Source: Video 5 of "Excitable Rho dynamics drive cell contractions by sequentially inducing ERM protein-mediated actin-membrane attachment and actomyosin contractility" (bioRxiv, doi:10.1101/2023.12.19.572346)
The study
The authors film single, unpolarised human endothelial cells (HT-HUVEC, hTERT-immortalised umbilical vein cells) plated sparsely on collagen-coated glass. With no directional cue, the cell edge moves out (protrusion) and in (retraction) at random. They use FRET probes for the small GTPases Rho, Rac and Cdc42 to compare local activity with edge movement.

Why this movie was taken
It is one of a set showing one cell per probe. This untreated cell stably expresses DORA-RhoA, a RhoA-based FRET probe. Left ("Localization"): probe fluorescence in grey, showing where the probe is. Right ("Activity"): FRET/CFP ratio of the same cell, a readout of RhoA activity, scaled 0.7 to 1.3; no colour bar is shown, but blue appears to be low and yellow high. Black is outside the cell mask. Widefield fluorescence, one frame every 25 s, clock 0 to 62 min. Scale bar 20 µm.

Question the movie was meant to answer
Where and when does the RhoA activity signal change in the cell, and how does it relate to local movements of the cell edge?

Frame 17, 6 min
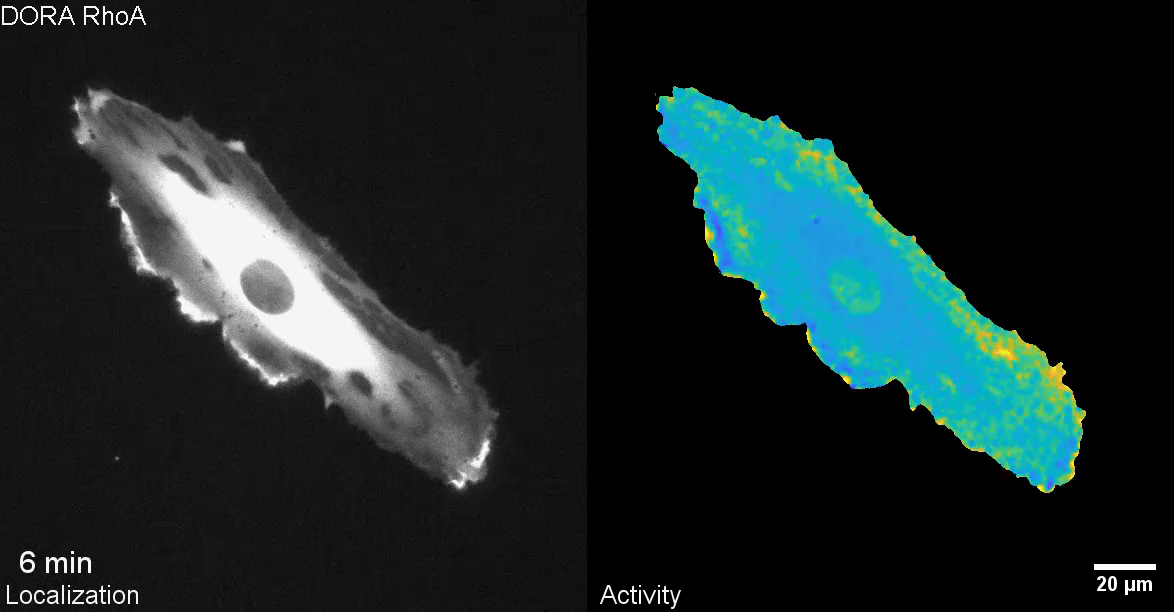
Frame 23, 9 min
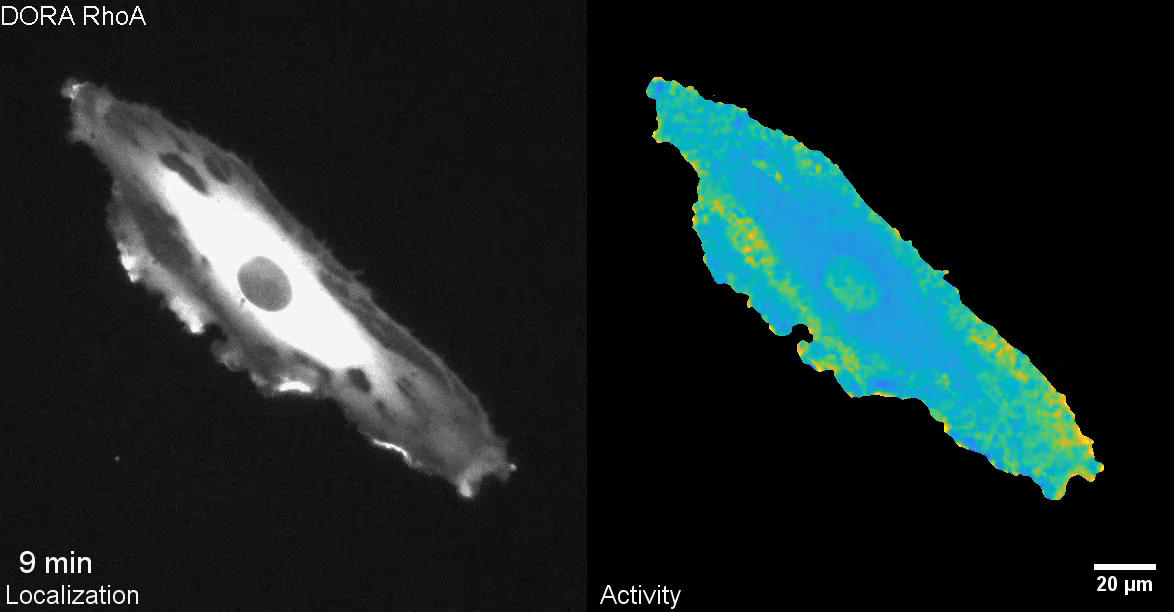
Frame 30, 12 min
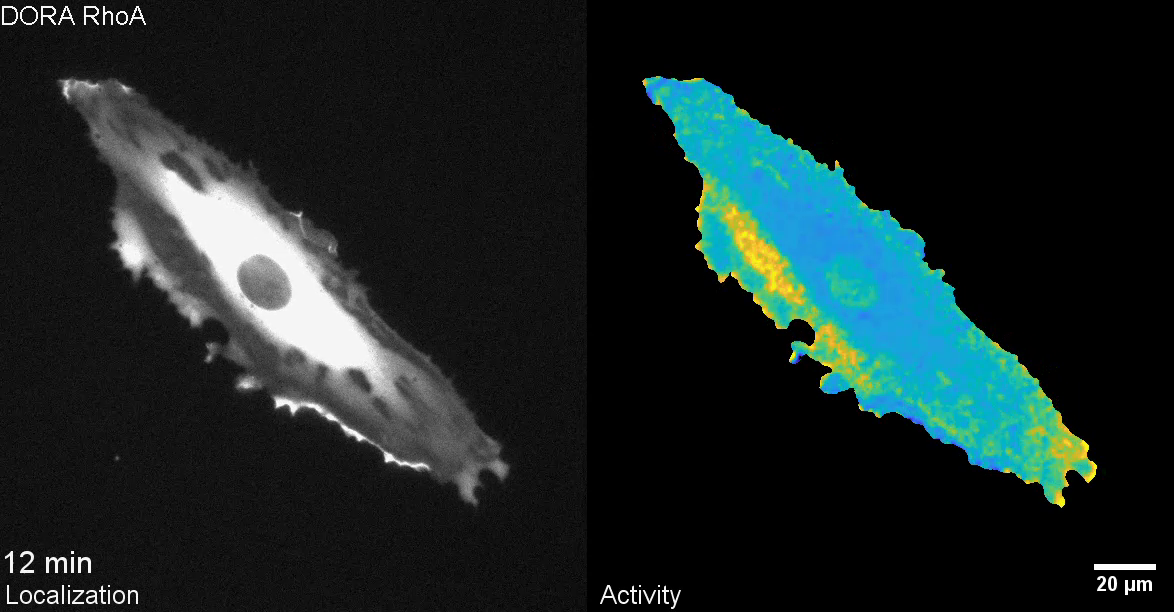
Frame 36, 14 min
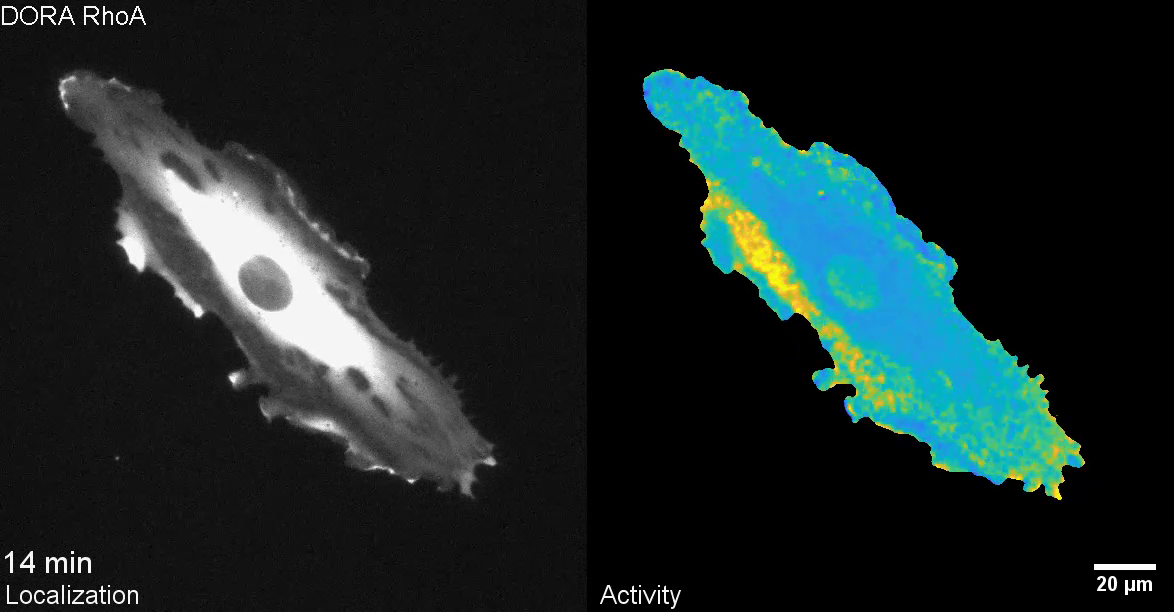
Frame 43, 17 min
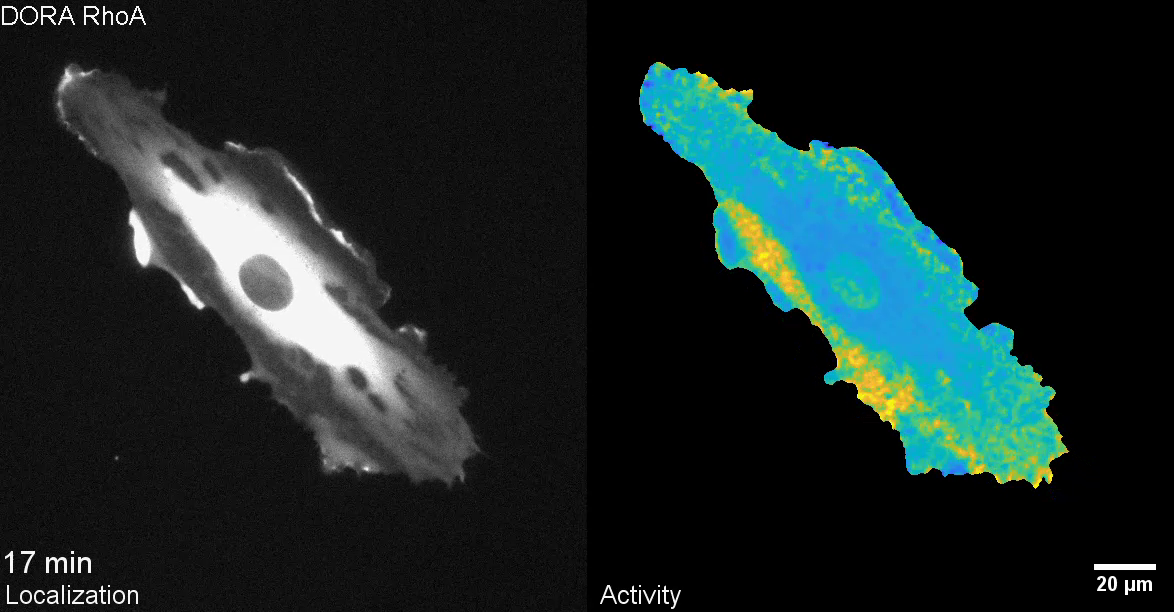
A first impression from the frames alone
RhoA activity tends to move toward the broad end on both flanks, although no external cue was given. Seen: in several episodes the tapered-half or nuclear end of an active zone fades while activity rises nearer the broad end. On the first receding flank the tapered-half hotspot fades as the broad-end band grows (frames 13-23). On the other flank the band moves from beside the nucleus toward the broad tip (frames 30-56). On the first flank again, the strongest patch shifts toward the broad end (about frames 64-73), and late activity shifts from the tapered half to a lobe nearer the broad end (frames 120-150). The notes describe shifts one at a time but not a shared direction across flanks and cycles. Inference: the cell may have a hidden internal polarity (gradient of thickness, adhesion age, microtubules or GEF-H1) that steers an otherwise excitable Rho zone. A counterexample is the patch that appears in the tapered half after the nuclear band (about frames 103-128), so this is a bias, not a rule.

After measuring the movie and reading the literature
Travelling RhoA zones lack a lasting shared direction
Zones of RhoA activity do travel along the long sides of this one cell, but both sides share a direction only in about the first 25 minutes; later one side keeps it and the other does not, so a fixed hidden polarity is not shown, although its cause was never tested.

What is missing comes first: this is one cell, the cause of any direction cannot be tested here, and the late reversal on one flank has no p value of its own.

The first reader saw RhoA activity shift toward the broad end on both flanks. I turned the colours back into approximate ratios and made an activity map along each flank. Lateral movement is there. On the upper (NE) flank all four large zones drift toward the lower right, at 2.6-5.5 um/min, although the one at 23-39 minutes is nearly synchronous at stricter thresholds. On the lower (SW) flank one clear early zone goes the same way (6 to 42 um, minutes 11-25), with two slow ones, while others go back or stay. At the middle threshold 3 of 3 NE and 4 of 8 SW zones go toward the lower right.

A direction index, which separates synthetic waves correctly, stays positive on NE, but on SW falls from 0.13 to -0.03 and -0.11 by thirds. Shuffling blocks in time gives p 0.054, 0.12 and 0.18 for both flanks together. A second registration agrees that the early SW bias is lost, but shows the reversal only weakly. The 'broad end' itself narrows and is the thinner end for part of the movie. A bias is therefore possible in the first 25 minutes, not shown for the hour.

In this cell, edge movement has the same directional sign as activity in 6 of 6 flank-thirds. Activity is high during retraction and correlates with protrusion 10-12.5 minutes before. I read this as Rho marking the retraction that follows a moving protrusion. That is inference: part of the delayed peak may reflect the repeating cycle, and which of edge or Rho leads is unknown. Removing dependence on probe intensity did not change the directions.

In five other movies, four show lateral travel by eye; net rotation beat the null in two (Rac V2, RhoB V8). Flanks had opposite axial signs in four of five; V6 had weakly equal signs, and V4 equal signs in its first two thirds. These counts do not suggest a general axial rule, but they are few.

The source appears to plot this cell in Fig. 2d, with the same slanted bands, and describes propagating Rho and retraction waves in Fig. 3j, as does its published version. The only addition is the count of directions, and it leaves the proposed hidden polarity unsupported.

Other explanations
1. Hidden axial polarity (thickness, adhesion age, microtubules, GEF-H1). For: NE large zones 4 of 4 +; both flanks + in about the first 25 min; summed p as low as 0.054; V4 early. Against: SW 4 of 8 + at threshold 0.045 and bias lost later; late NE drift continues while the LR tip thins; opposite flank signs in 4 of 5 other movies. Named causes cannot be tested here. About 0.12.
2. Independent patches that look like movement. For: SW and most summed p values lie within the shuffle null; the NE zone at min 23-39 is almost synchronous; the late NE patch near s 25-50 is separate. Against: continuous slanted tracks (NE min 2-15, r 0.96; SW min 11-25, r 0.98). About 0.18 as the reason for the apparent shared direction.
3. Probe geometry bias. For: band correlation with log intensity -0.43, kymograph correlations -0.46 and -0.47, paper's Supplementary Fig. 1. Against: directions stay after regression; intensity has no asymmetry (-0.01, 0.02). About 0.05 for direction; it can alter amplitude.
4. One rotation sense in this cell: a special form of the best explanation. NE + with late SW - is clockwise, the early SW zone is not; perimeter index 0.056, p 0.42; flank difference p 0.09-0.31. Not established.

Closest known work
Nearest, opened in passages: PMC11378911, published version of the source. Same: propagating waves of Rho activity and edge retraction, and pulses. Left as new: only the count of directions by flank, which does not establish a bias.
PMC10724141 (opened, passages): Rac in protrusion then Rho in retraction in A431 cells; same order; no flank direction in the passages read.
PMC3305346 (opened, passages): curvature and protrusion waves go front to back on roughly alternating sides of migrating Dictyostelium; nearest to an axial direction on both sides, but polarised amoebae without a Rho probe.
PMC7380942 (abstract only): propagating waves in the RhoGTPase network between leading and trailing edges; polarised cells.
PMC7710677 (abstract only): GEF-H1 amplification sets Rho pulse dynamics; no steering in the abstract.

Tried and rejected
Lasting shared bias: not established (summed p 0.054-0.18; 7 of 11 zones). Steady clockwise rotation: p 0.42. Probe intensity as source of direction: not supported after regression. Frame splicing or repeats: no jump or zero difference. Two scripts failed because the axis range was too short for a cell of about 190-220 um; fixed in a check. Needed but not run: many cells of one probe, a shuffle null for the late SW reversal and for the velocity correlations, edge velocity in other movies, later migration direction or centrosome position (not available). Limits: compressed 8-bit colour, approximate ratio inversion, saturated centre of the localisation panel, threshold-dependent zones.

